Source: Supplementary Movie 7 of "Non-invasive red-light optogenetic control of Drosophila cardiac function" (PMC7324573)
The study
The authors express light-sensitive opsins in the fly heart (24B-GAL4 driver), shine 617 nm red LED light on intact animals, and image the heart at the same time by optical coherence microscopy (OCM), at several developmental stages.

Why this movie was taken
It shows one late pupa carrying UAS-NpHR; 24B-GAL4 (halorhodopsin, an opsin used elsewhere to inhibit neurons), given one continuous 10 s red-light exposure covering the whole heart tube. Top: label-free OCM cross-section; grey level is back-reflected near-infrared light, not a fluorescent marker. The paper says late pupae were imaged at the anterior heart. Scale bars 20 µm in both directions. Bottom: a plot that builds up as the movie runs, of "Dimension-Z" (µm, presumably heart size along the depth axis) against time (s). Black is the measurement, the red asterisk the current point, and the red step line presumably the light (raised = on, about 11 to 21 s). Total about 31.5 s; the paper gives about 130 frames/s for acquisition, but the movie has fewer frames.

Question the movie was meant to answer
Does the heart's beating differ before, during and after red-light illumination in this late pupa, and if so, how and when?

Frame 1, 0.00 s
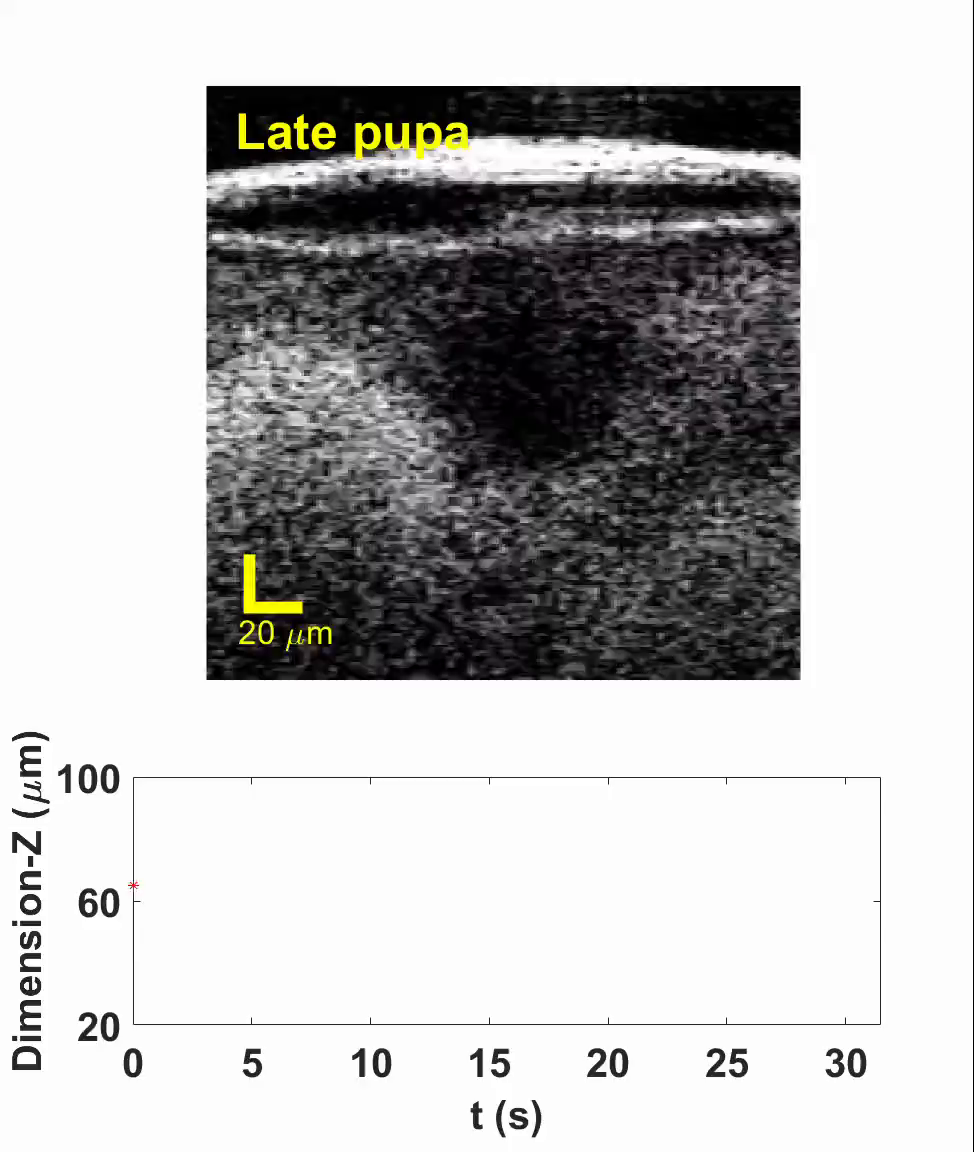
The fly heart is a muscular tube under the dorsal body wall, built from paired cardiomyocytes that enclose a hemolymph-filled lumen. In an open circulation, it pumps hemolymph toward the head. The beat is known to be myogenic: pacemaker activity in the muscle triggers calcium entry and contraction, the lumen narrows, then the wall relaxes and the chamber refills.

Here the tube is cut in cross-section, probably at its wide anterior chamber. Hemolymph scatters little light, so the lumen is the dark, rounded space beneath two reflective layers, probably the pupal case and the new adult cuticle. The strongly scattering tissue on either side is likely fat body, and the thin heart wall is hard to separate from it.

The 24B driver directs NpHR to muscle, including cardiomyocytes. Red light should make this pump carry chloride inward, hyperpolarizing the cells and holding them below the threshold for firing. The test is whether the pacemaker falls silent, and whether the heart then stays relaxed and later restarts.

For now the light is presumably off. The lumen is open, at about 65 µm deep, which would suit a filled or relaxed chamber, but one time point cannot establish beat phase, rate or rhythm.

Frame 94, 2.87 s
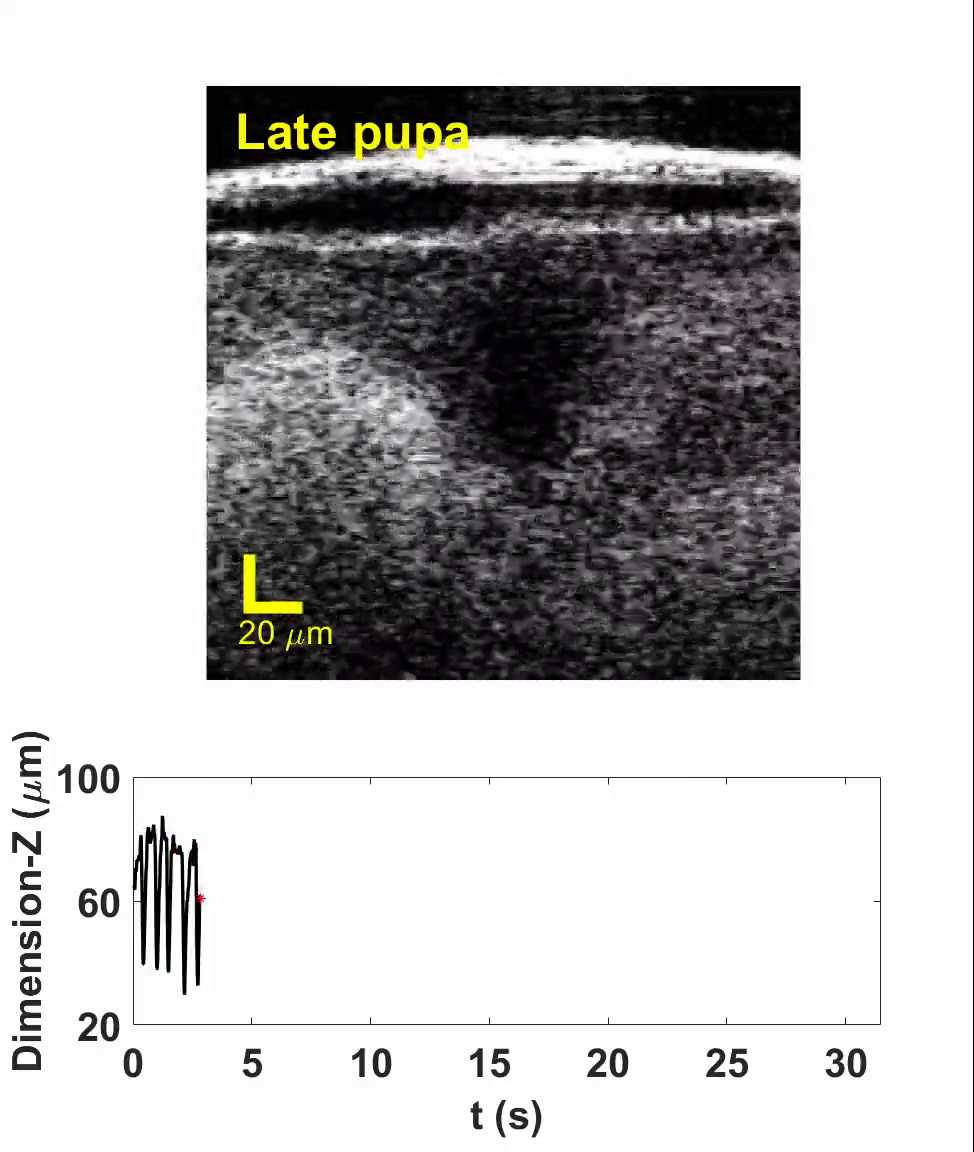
The heart is beating spontaneously and strongly before the light: five contractions in under 3 s, about 0.5 to 0.65 s apart, or roughly 1.8 beats per second. Each twitch takes the chamber's depth from about 75-87 µm down to 30-40 µm, a shortening of more than half, and the lumen also narrows sideways, as expected when circular myofibrils squeeze the tube and expel hemolymph.

The wall closes abruptly, reopens within a fraction of a second, then stays wide until the next beat. This fits a brief calcium transient: calcium enters and is released from stores, then SERCA pumps it away. Elastic recoil and suspension by the alary muscles probably help reopen the tube.

At 2.87 s the chamber is partly refilled after its fifth squeeze, at about 61 µm. The opening 65 µm was likewise mid-refilling, not full relaxation. NpHR should be idle without light, so this slightly uneven rhythm is the baseline for the test.

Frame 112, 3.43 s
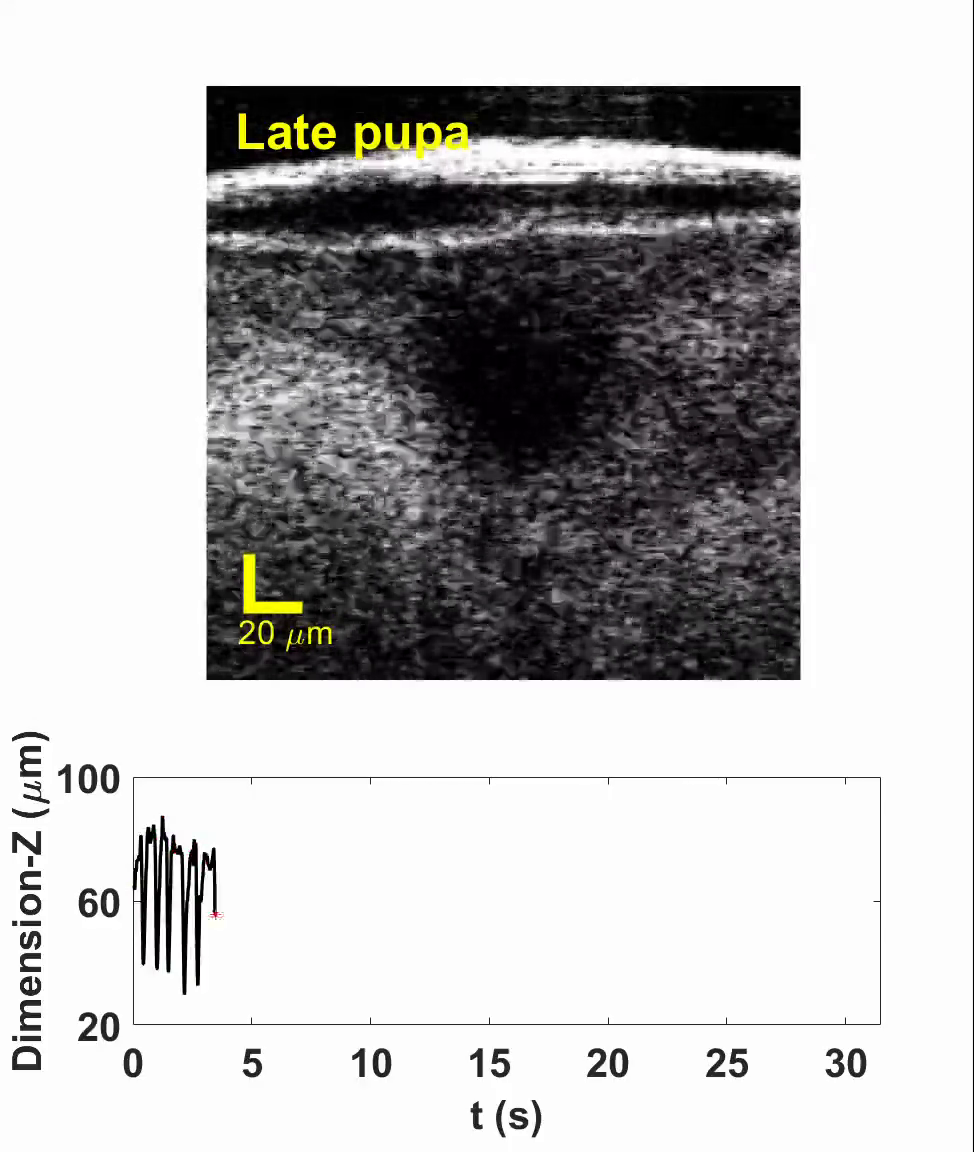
The heart finishes refilling, rests open, then starts its sixth beat. The wall relaxes quickly: lumen depth recovers from 61 µm to about 71 µm within 0.1 s, and the cavity widens sideways as hemolymph re-enters. It then holds near 71-77 µm for roughly 0.35 s, so filling is nearly complete well before the next beat. During this pause calcium is probably low while the pacemaker cells drift toward threshold.

Depth then falls abruptly to 56 µm by 3.43 s, with the floor of the tube rising. The lumen is still broader than it was at a similar depth during refilling, so the squeeze is probably only partway through.

This beat starts about 0.7 s after the last trough, making this cycle slightly longer than the earlier ones. With no light step yet shown, that is spontaneous variation in pacing, and a single long gap during illumination would not by itself show NpHR inhibition.

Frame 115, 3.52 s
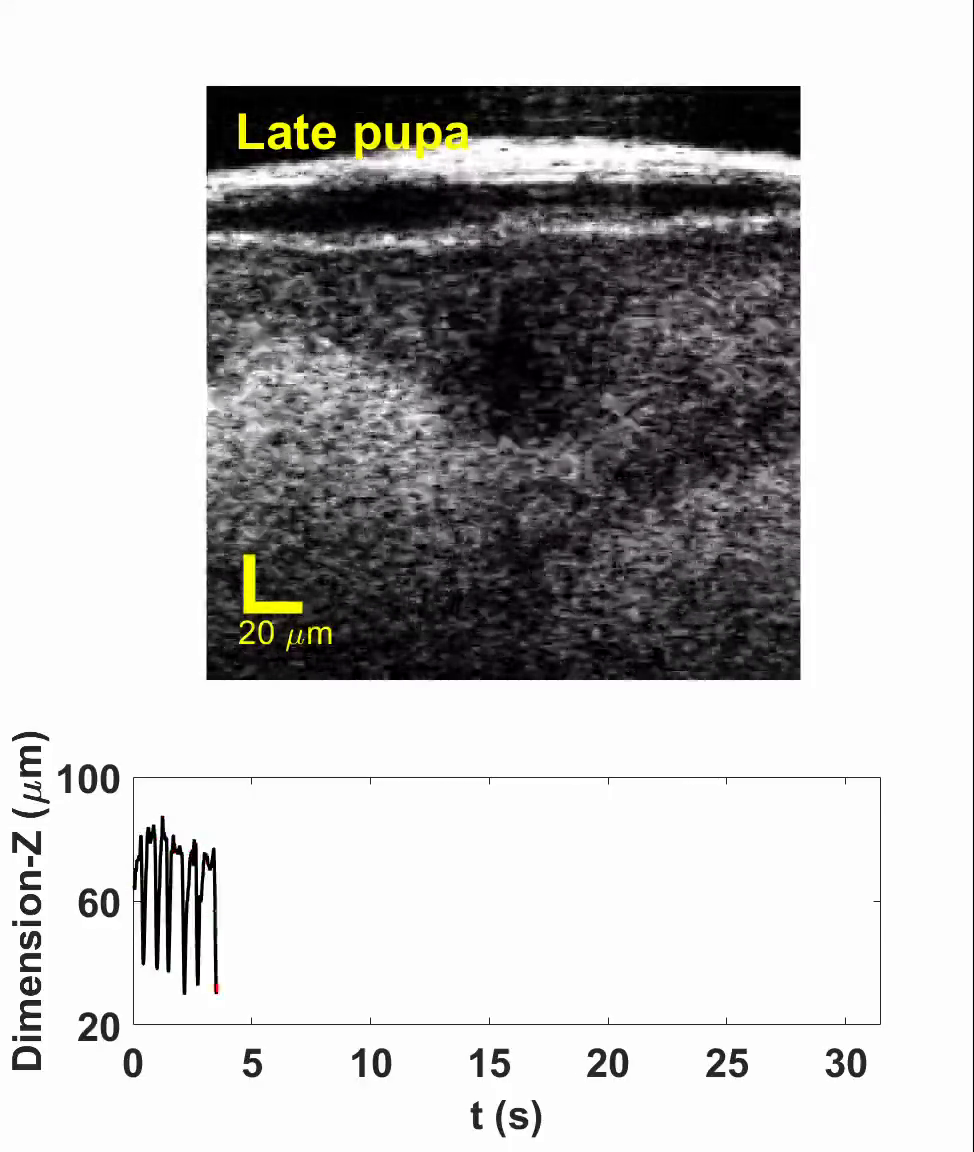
The heart completes its sixth squeeze, confirming that the previous frame caught it partway through contraction. Lumen depth drops from 56 to about 30 µm in under 0.1 s, a shortening of about 60% from the 77 µm resting size. The floor rises, the width shrinks to well under half, and the flanking tissue, probably fat body, moves in a little. The circular myofibrils are therefore closing the tube from several sides and expelling hemolymph. The greyer rim around the small remaining lumen may be the cardiomyocyte wall thickening as it shortens, though the wall is not resolved clearly enough to be sure.

This trough comes about 0.8 s after the last, the longest cycle so far, yet the beat is among the deepest. The deepest troughs, near 30 µm, follow the longest pauses, hinting that rest allows fuller calcium reloading or better recovery of the contractile machinery; six beats cannot settle this. Before the light, then, a slower beat need not be a weaker one, so NpHR's effects on rate and on strength should be judged separately.

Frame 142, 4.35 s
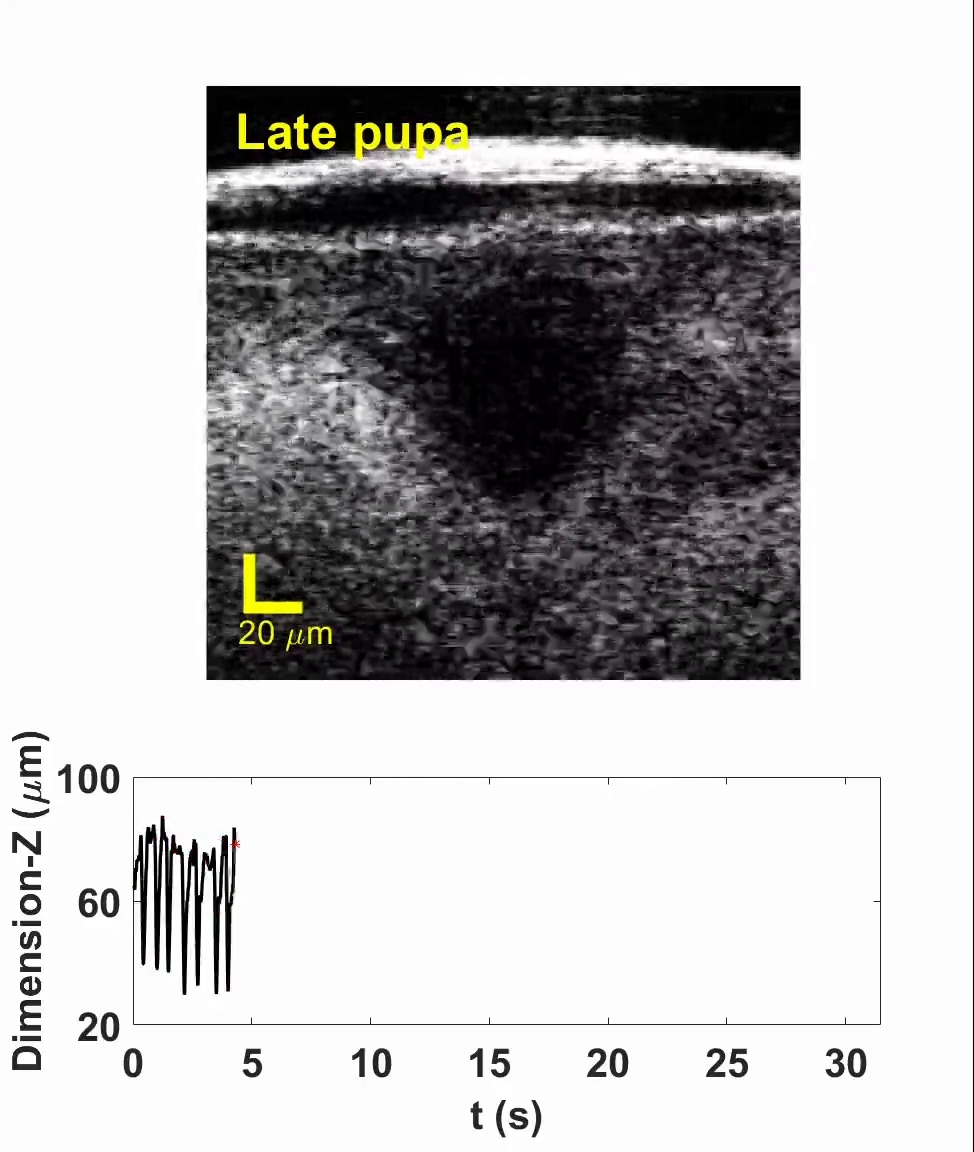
The heart completes its seventh beat and refills, still without the light step. After the sixth squeeze, lumen depth recovers to about 81 µm by 3.80 s, then plunges to about 31 µm near 4.0 s, a shortening of roughly 60%. This cycle lasted only about 0.5 s, yet the squeeze is nearly as deep as the sixth. That weakens my earlier suggestion that longer rest gives a deeper beat: calcium stores can evidently support a full contraction after a short pause, and the deeper recent troughs may instead be slow drift.

Refilling appears to have two stages. The chamber springs back to about 57 µm by 4.08 s, reaches only 63 µm by 4.20 s while still narrow, then widens and deepens to about 79 µm by 4.35 s. Probably early relaxation and elastic recoil reopen the tube, and continued relaxation plus hemolymph inflow then distend it, although imprecise tracing of the wall could exaggerate the shoulder.

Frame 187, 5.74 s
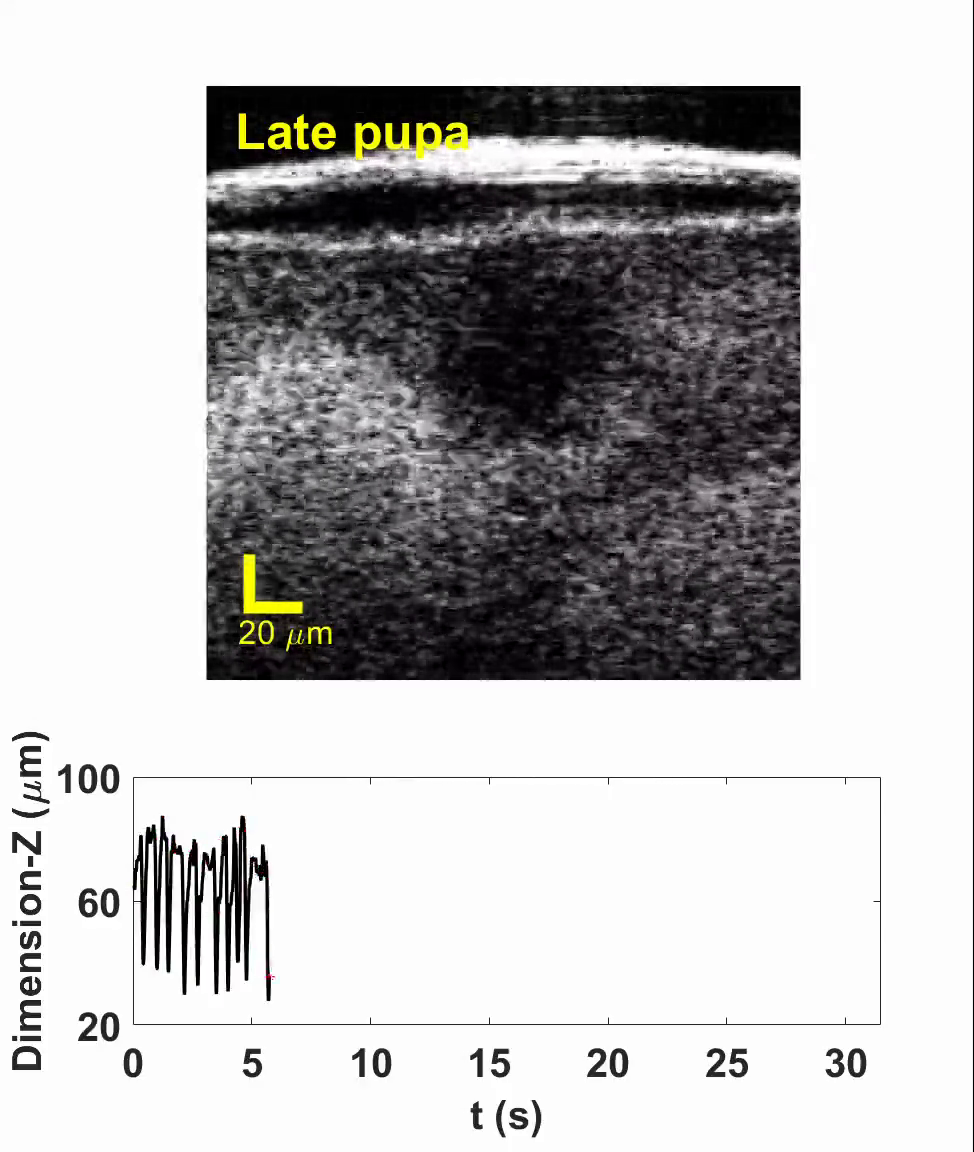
The heart's pacing turns irregular while the light is presumably still off. Two quick beats, with troughs near 4.4 and 4.8 s, come only about 0.4 s apart. The chamber then stays open at about 67-78 µm until a tenth squeeze near 5.7 s, after the longest cycle so far, roughly 0.9 s. At 5.74 s it is just starting to reopen, at about 35 µm.

The quick beats reach only about 40 and 34 µm, whereas the beat after the pause reaches 28 µm, the deepest yet. This partly revives the idea that rest restores calcium release, though the strong seventh beat shows rest is not the only factor. The pause may reflect pacemaker recovery after rapid firing, or a switch between pacemaker sites at the two ends of the heart, known in adult flies; one cross-section cannot distinguish them.

Between the quick beats the lumen first deepens past 80 µm while still narrow, then broadens fully just before the next squeeze at about 4.7 s. The short interval therefore cut the time spent full rather than the final filling of this section, and the shallower squeezes are not simply explained by an empty chamber.

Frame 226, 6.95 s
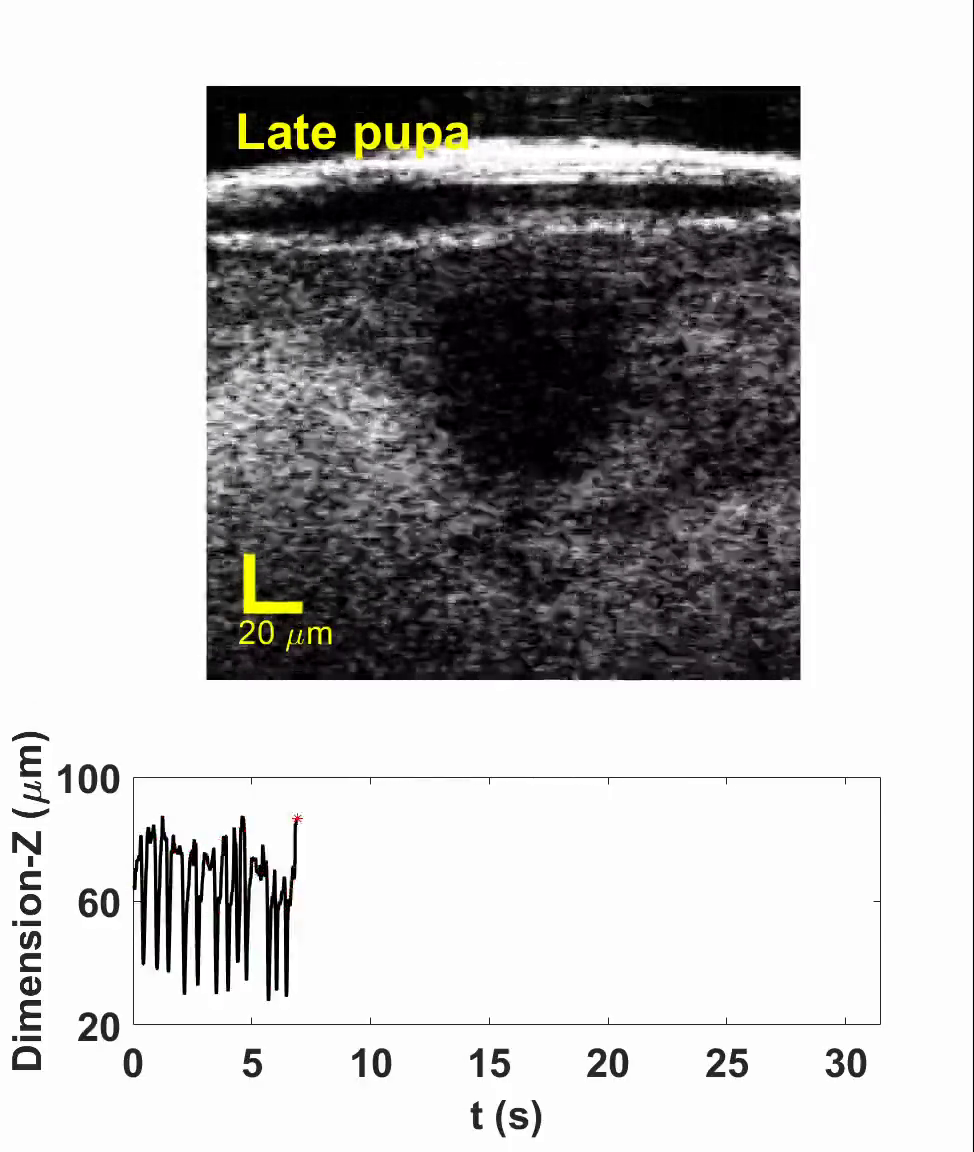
The heart fires a short run of rapid beats and then refills fully, with no light step yet. After the pause and tenth squeeze, two more contractions follow, with troughs near 6.1 and 6.5 s. The intervals of about 0.35 and 0.45 s are among the shortest so far, so baseline pacing swings more than twofold.

Both beats still close the chamber to about 30 µm, further weakening the idea that rest is needed for a deep squeeze. What suffers is filling: depth recovers to only about 70 µm or less between these beats, and before the twelfth the lumen also stays small in cross-section, so that stroke is reduced because the next beat interrupts refilling.

After the twelfth beat, refilling again shows a shoulder near 58-60 µm, and the lumen is broad again at about 70 µm by 6.73 s. The plotted depth then climbs to about 87 µm by 6.95 s, but the lumen's floor and cross-section hardly change over that time. The tube is probably already full by 6.73 s, and the late stretch is mostly a jump in the traced wall.

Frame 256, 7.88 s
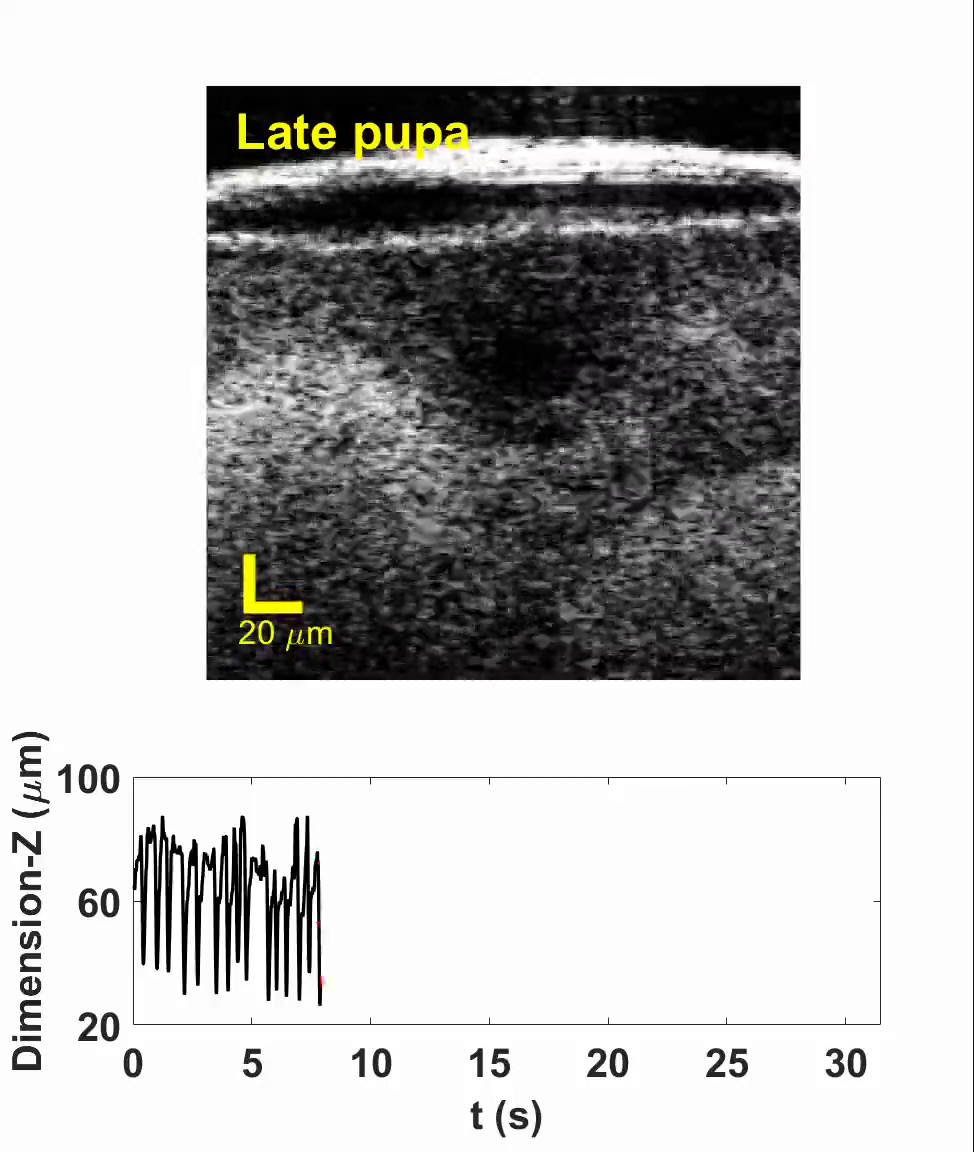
The heart keeps up its quick run, with three more contractions at about 7.0, 7.4 and 7.85 s, still before any light step. Six beats since 5.7 s, about 0.35-0.5 s apart, make roughly 2.3 per second against 1.8 at the start. The pacemaker has sped up on its own, so any slowing under light must be judged against this drifting rate.

Lumen depth reaches about 87 µm just before both the thirteenth and fourteenth squeezes, but only 76 µm before the fifteenth. Before the fourteenth the lumen really does swell: it widens as well as deepens in the last instant before it closes. Sideways squeezing would narrow it, so a better guess is hemolymph pushed in from neighbouring segments as the contraction wave approaches, although fast elastic refilling could look the same.

The troughs, about 28, 37 and 27 µm, show that a deeper chamber does not guarantee a tighter squeeze. By 7.88 s the tube is just reopening, at about 34 µm, with a small lumen inside a greyer rim that may be thickened, contracted wall.

